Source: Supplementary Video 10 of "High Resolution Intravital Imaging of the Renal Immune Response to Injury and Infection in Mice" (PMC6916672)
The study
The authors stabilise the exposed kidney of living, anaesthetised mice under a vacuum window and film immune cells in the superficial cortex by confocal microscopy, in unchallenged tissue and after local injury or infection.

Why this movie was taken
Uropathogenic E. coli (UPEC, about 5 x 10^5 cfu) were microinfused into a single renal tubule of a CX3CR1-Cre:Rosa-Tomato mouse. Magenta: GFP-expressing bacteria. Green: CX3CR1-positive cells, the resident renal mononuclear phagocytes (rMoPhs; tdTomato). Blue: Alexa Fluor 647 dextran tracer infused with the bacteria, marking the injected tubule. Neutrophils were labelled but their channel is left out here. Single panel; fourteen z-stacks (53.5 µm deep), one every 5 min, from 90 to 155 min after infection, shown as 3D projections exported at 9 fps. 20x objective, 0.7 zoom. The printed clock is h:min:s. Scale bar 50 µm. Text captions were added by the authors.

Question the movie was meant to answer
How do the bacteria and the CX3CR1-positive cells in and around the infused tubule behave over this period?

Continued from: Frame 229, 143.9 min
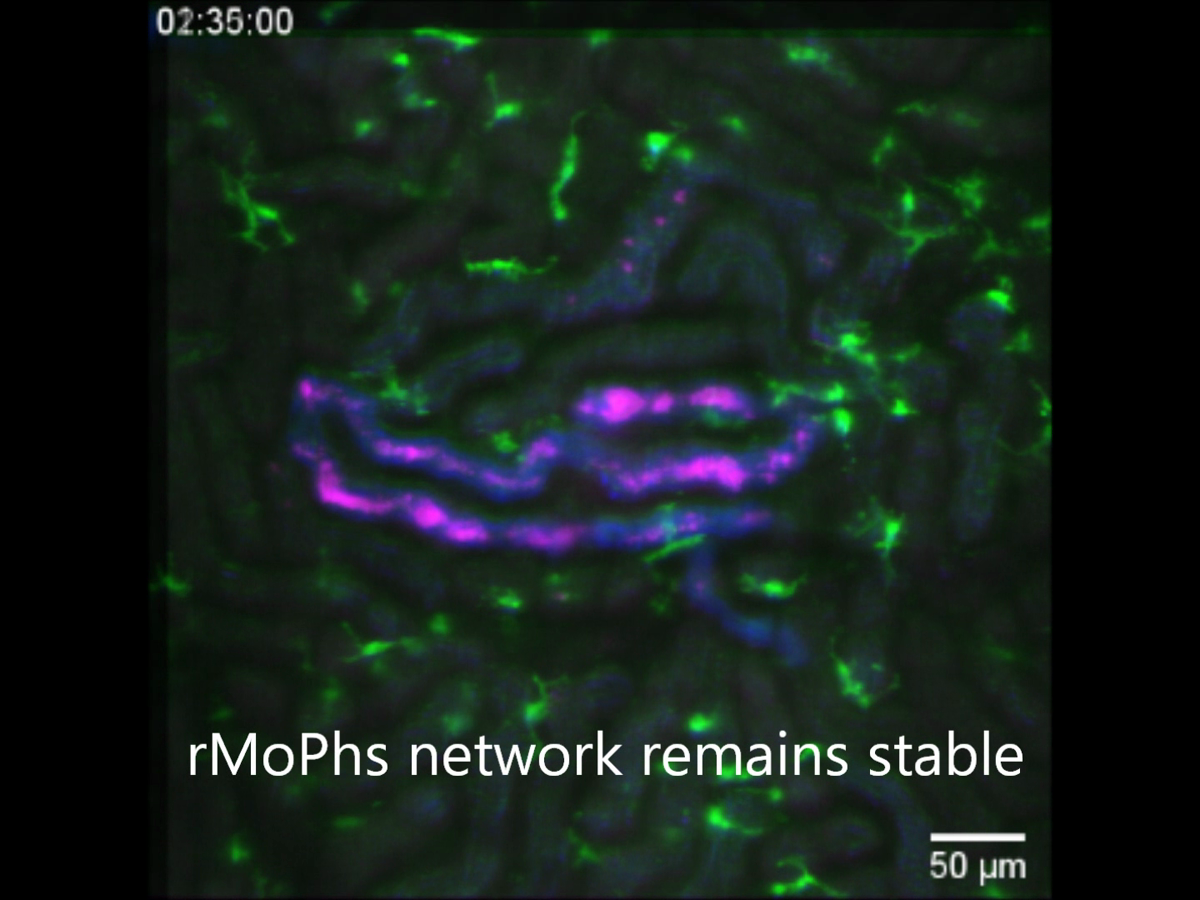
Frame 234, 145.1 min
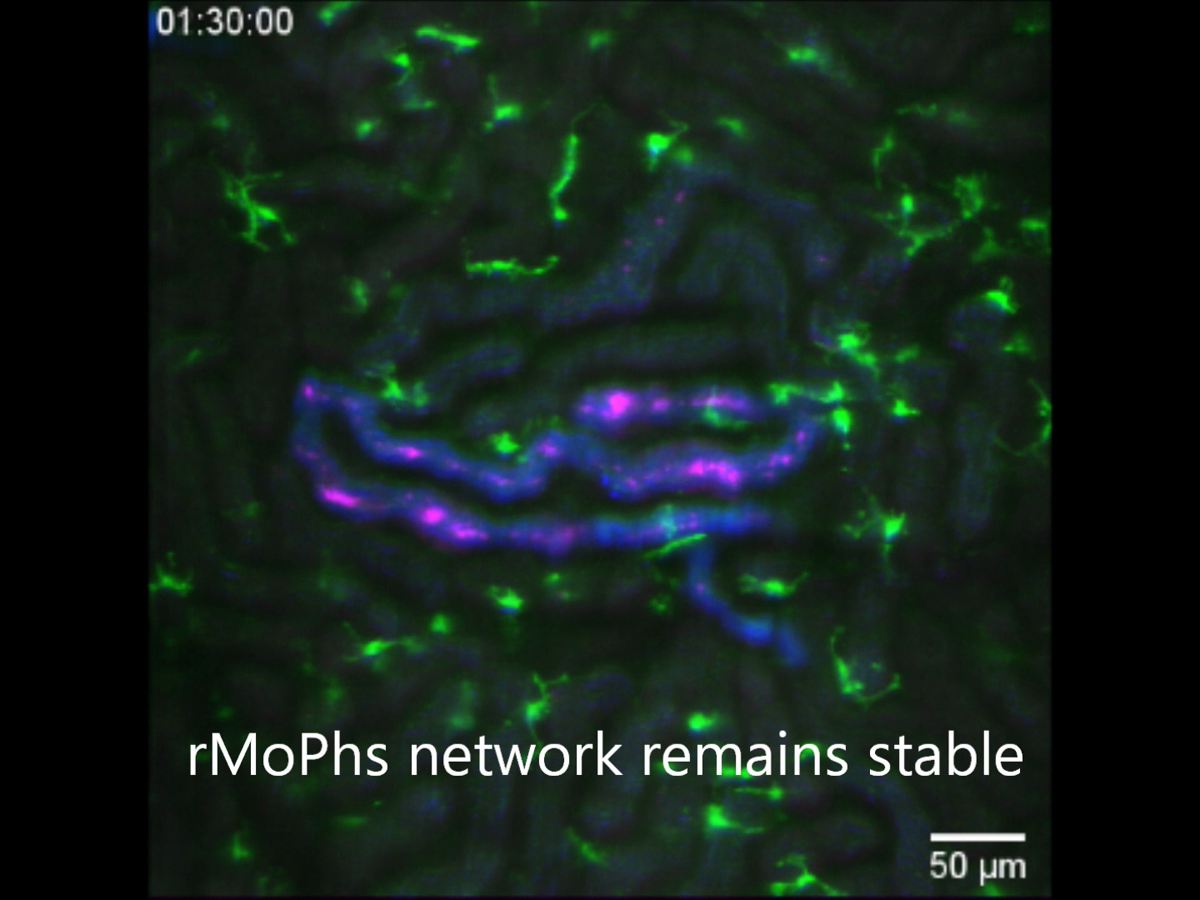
The tissue is not reversing its infection: the display dissolves from 2:35 back to 1:30, which confirms that the image mixing in earlier was the opening state. Read forward in time, the comparison tests the authors' claim of stability. Most rMoPh bodies have a counterpart at the same site 65 min apart, and hardly any new ones appear, so the network is stable in layout.

It is less stable beside the infection. About half of the bodies within 50 µm of the infected loops end with less than half their early signal, against about one in six farther away. The curved phagocyte under the short upper limb is distinct at 1:30 but nearly lost by 2:35, and the compact cell below the lower limb is reduced to a sliver. Retraction, damage or a local change of depth could each explain this, and the difference is suggestive rather than firm. The cell beyond the side limb has a long lateral foot only in the early state.

The faint bacterial puncta outside the bend almost disappear in the early state but are weakly present there at the same places. They therefore brightened from early foci and do not by themselves show spread.

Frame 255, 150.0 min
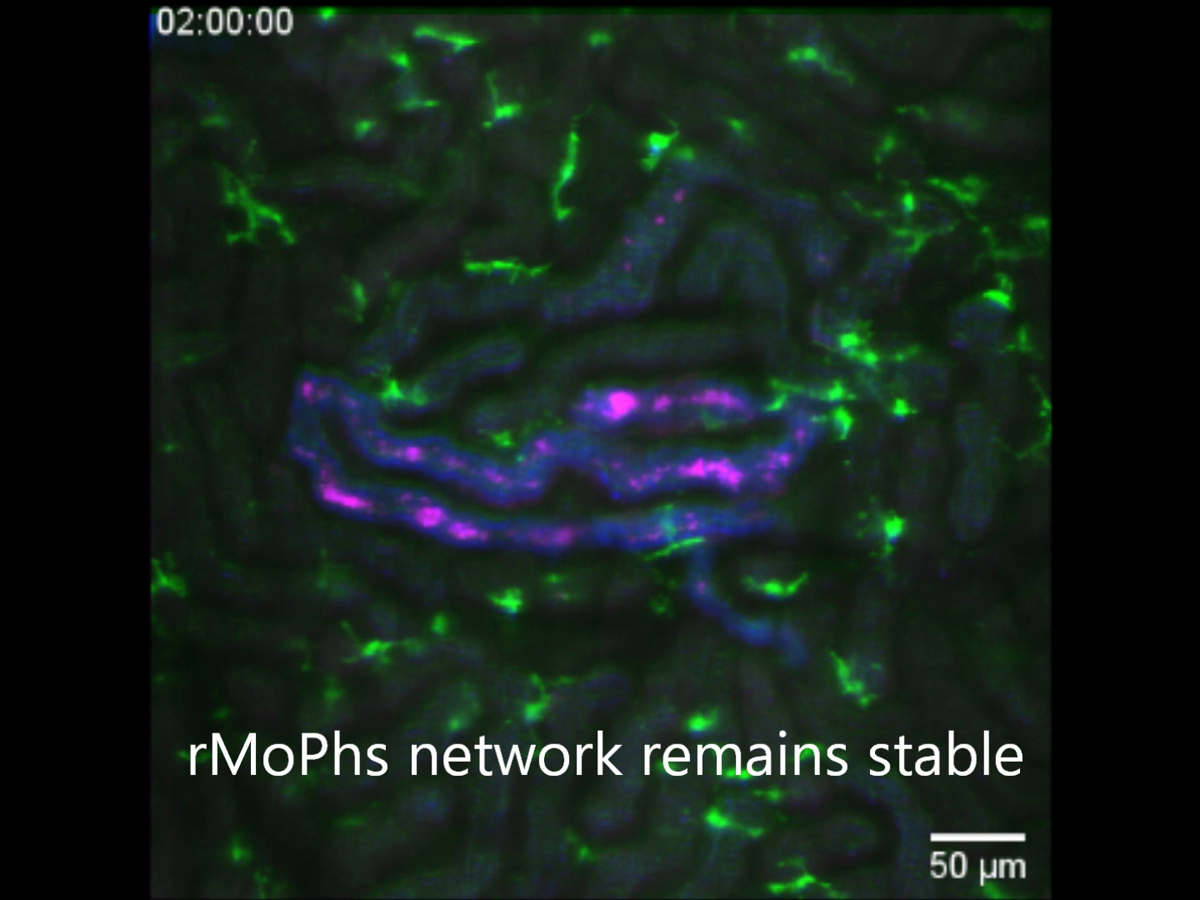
The UPEC build-up was already under way in the first half hour, but slowly: the display moves from 1:30 to 2:00, so the change spans 30 real minutes, and the total signal rises by about a third. Bacterial signal strengthens along the middle limb and the far part of the lower limb, and the clumps in the short upper limb thicken, all without leaving their sites. The isolated puncta in the fainter upper segment gain about 70 per cent, whereas the clump region at the turn barely grows, so not all groups multiply, or make GFP, at the same pace. Less than one division on average would account for the total. Dextran falls by about 40 per cent in the side limb and less in the other loops, consistent with clearance or local uptake. The faint puncta outside the bend are weakly visible at 2:00.

The rMoPhs keep their positions but reshape. The curved phagocyte under the upper limb has largely faded by 2:00, placing most of its change early, and the compact cell in the hollow of the middle limb has lost over half its signal. The cell beyond the side limb has shortened its lateral foot. Cells in uninfected cortex also trim fine processes, so process turnover is not clearly a response to infection.

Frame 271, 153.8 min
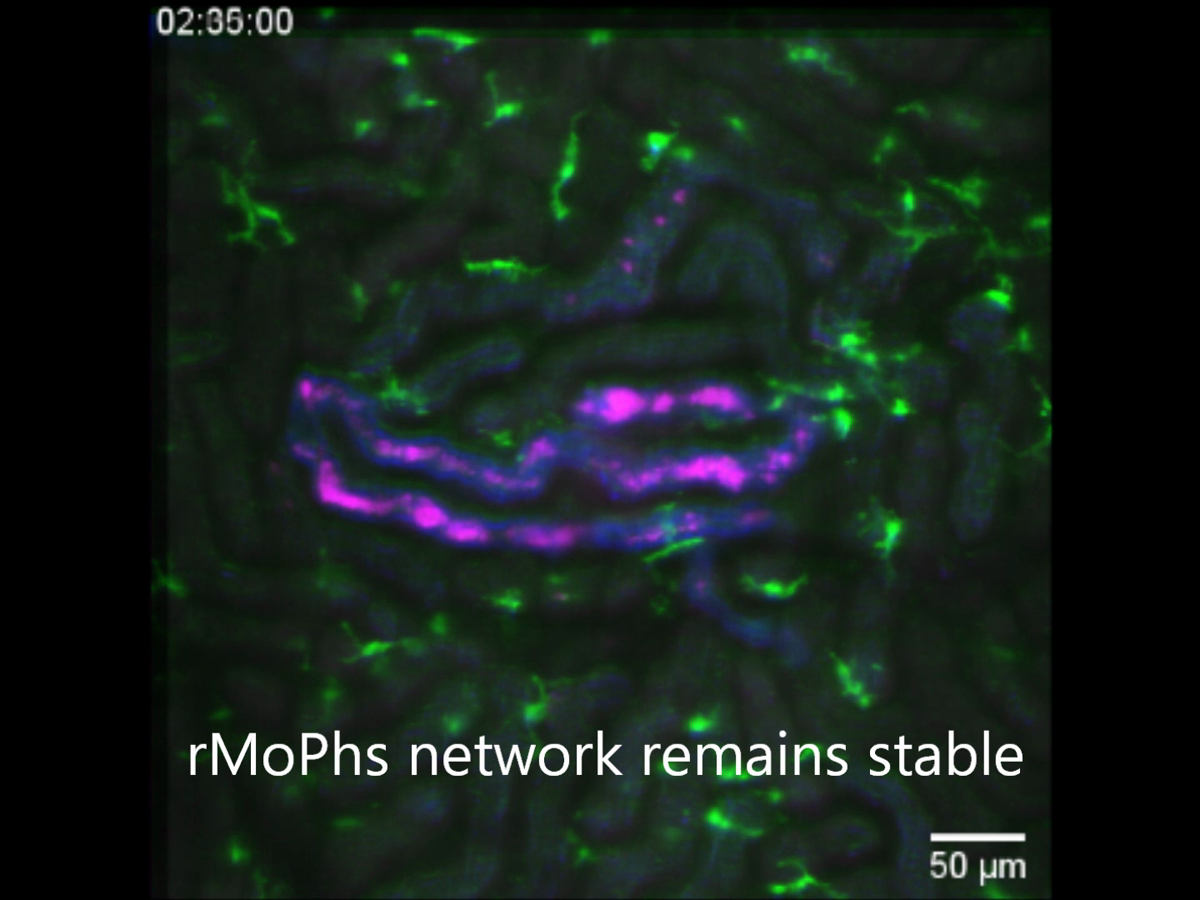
The UPEC build-up accelerated through the second part of the recording, as a dissolve from 2:00 toward 2:35 compares states 35 real minutes apart. Where the first half hour raised the signal by about a third, this one roughly doubles it, thickening puncta into near-continuous streaks along the lower limb and at the turn into it, and swelling the clumps in the short upper limb. Retained bacteria leaving a slow phase and dividing about every half hour would fit, though brighter GFP per cell could mimic it.

The faint bacterial puncta just outside the bend brighten at their existing sites. So does a tiny spot beside a dim phagocyte fragment below the lower limb, which was already present at the start and has kept its place. A stationary focus that grows fits a small retained group better than bacteria in transit, and overlap in depth prevents any claim of uptake.

The rMoPhs keep their sites. The cell beside the infected upper bend fragments and the compact one below the nephron dims, placing these changes after 2:00, while the elongated cell against the lower limb hardly alters. None gather despite the heavier load.

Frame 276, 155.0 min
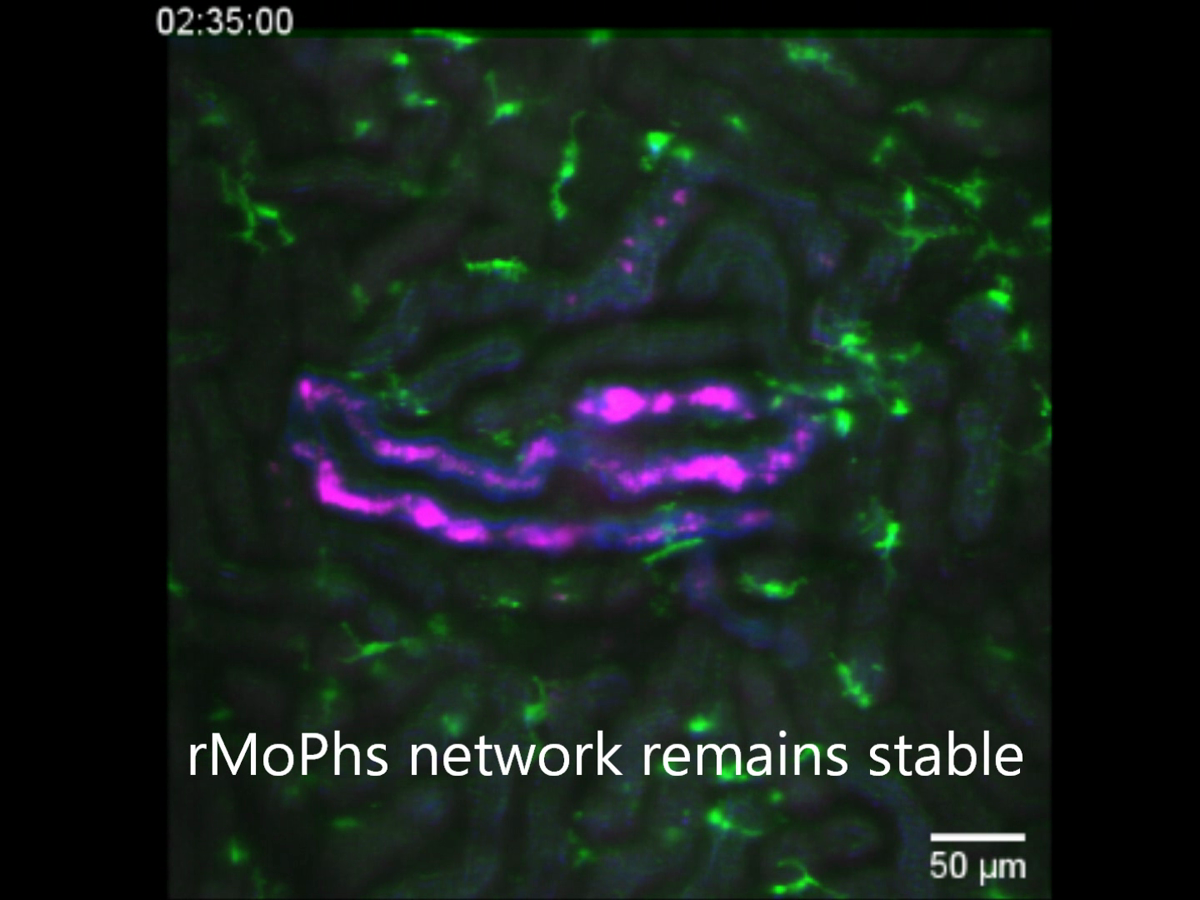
The dissolve completes at 2:35, so the nephron is seen again in its final state, with no new progress beyond it. UPEC fill long stretches of the loops they already occupied at 1:30, with at least 2.5 times the early signal, which still fits growth of retained bacteria better than spread along the tubule, though brighter GFP per cell could add to it. Dextran is faintest in the side limb, where few bacteria lie.

With the 2:00 image gone, the tiny bacterial spot below the lower limb remains while the phagocyte fragment beside it dims, so nothing supports uptake there. The faint puncta outside the bend persist too. Both have held their places since 1:30, so they give no evidence of bacteria crossing the tubule wall during the recording, although their compartment is unresolved.

The compact rMoPh below the nephron is now a thin sliver and the one beside the upper bend is broken up, with their remnants still at their sites. Over 65 min the resident network probed but did not gather, and some of its cells nearest the infection faded or fragmented. Its signalling is not shown. Neutrophils are also missing here; the companion recording of this field shows them collecting along the tubule and on the cell below it.

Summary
A cortical nephron carries filtrate inside an epithelial wall, while CX3CR1-positive rMoPhs occupy the interstitium outside and sample it with motile processes. At 1:30 the UPEC lay as clumps and puncta along dextran-marked loops. Their signal rose at those sites about 1.3-fold by 2:00, 1.9-fold by 2:20 and 2.8-fold by 2:35, roughly doubling in the last half hour; the brightest clumps saturate, so these are minimum values. Attached or trapped bacteria dividing in place explain this best, as in rat tubules, where attached UPEC fill the lumen within 4 to 5 h [PMC3044688]. Brighter GFP per cell could contribute. Dextran weakened unevenly, by about two thirds in the side limb and a third in the middle limb, so uniform bleaching is not the whole cause.

Most rMoPh bodies stayed anchored for 65 min, near the infection and far from it, while many extended and withdrew processes within five minutes. None visibly gathered. Several beside the loops faded or broke into fragments, two of them abruptly at 2:20 while distant cells held their signal. The later dissolves between 1:30, 2:00 and 2:35 are replays, so nothing reversed.

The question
The movie answers partly. Bacterial signal builds up mainly within the loops already occupied, while the rMoPhs hold their sites, reshape and do not accumulate (compare the clock times 1:30, 2:20 and 2:35). The authors' "stable" therefore applies to the network's layout, not to its processes or to every cell: about half of the bodies within 50 µm of the loops lost more than half their signal, against about one in six farther away.

Bacterial growth is likely but not proven. No uptake is convincing, and a projection cannot separate lumen, epithelium and interstitium. Recording starts at 90 min without an uninfected control; distant cells are only an internal comparison. Cytokine output is not measured. The neutrophil channel is omitted, but the authors' companion recording of this same field shows it: the area covered by neutrophils within 20 µm of the infected loops rises about 3.5-fold between 1:30 and 2:25, mostly after 2:00, and hardly at all beyond 100 µm. The recruited response is thus neutrophilic, while the resident cells stay where they are.

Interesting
1. A row of separate puncta in the fainter upper segment brightens about threefold without moving. Each may be a small colony founded by retained bacteria. Fainter puncta outside the turn into the lower limb, and a spot below that limb, behave alike: weakly present at 1:30, fixed, and brightening steadily, so they are not evidence of escape. Fixed position is well supported; clonality and compartment are guesses. Infusing a mixture of two differently labelled strains would test the first, and single optical sections with labelled basement membrane the second.

2. Two rMoPhs beside the nephron fragment at 2:20. In the companion recording, neutrophils gather on the one below the nephron from 2:10, before it breaks up. Contact, damage or a local depth change could explain this. The timing is clear for that one cell, but the cause is unknown. A viability dye, optical sections and the same imaging after neutrophil depletion or around a sham-infused tubule would decide.

3. The side limb loses the most dextran while holding few bacteria. Local flow or epithelial uptake may differ there, so tracer loss need not follow bacterial load. The loss is clear, its cause unknown. A second tracer pulse, a dextran-only tubule and bleaching controls would separate the explanations.

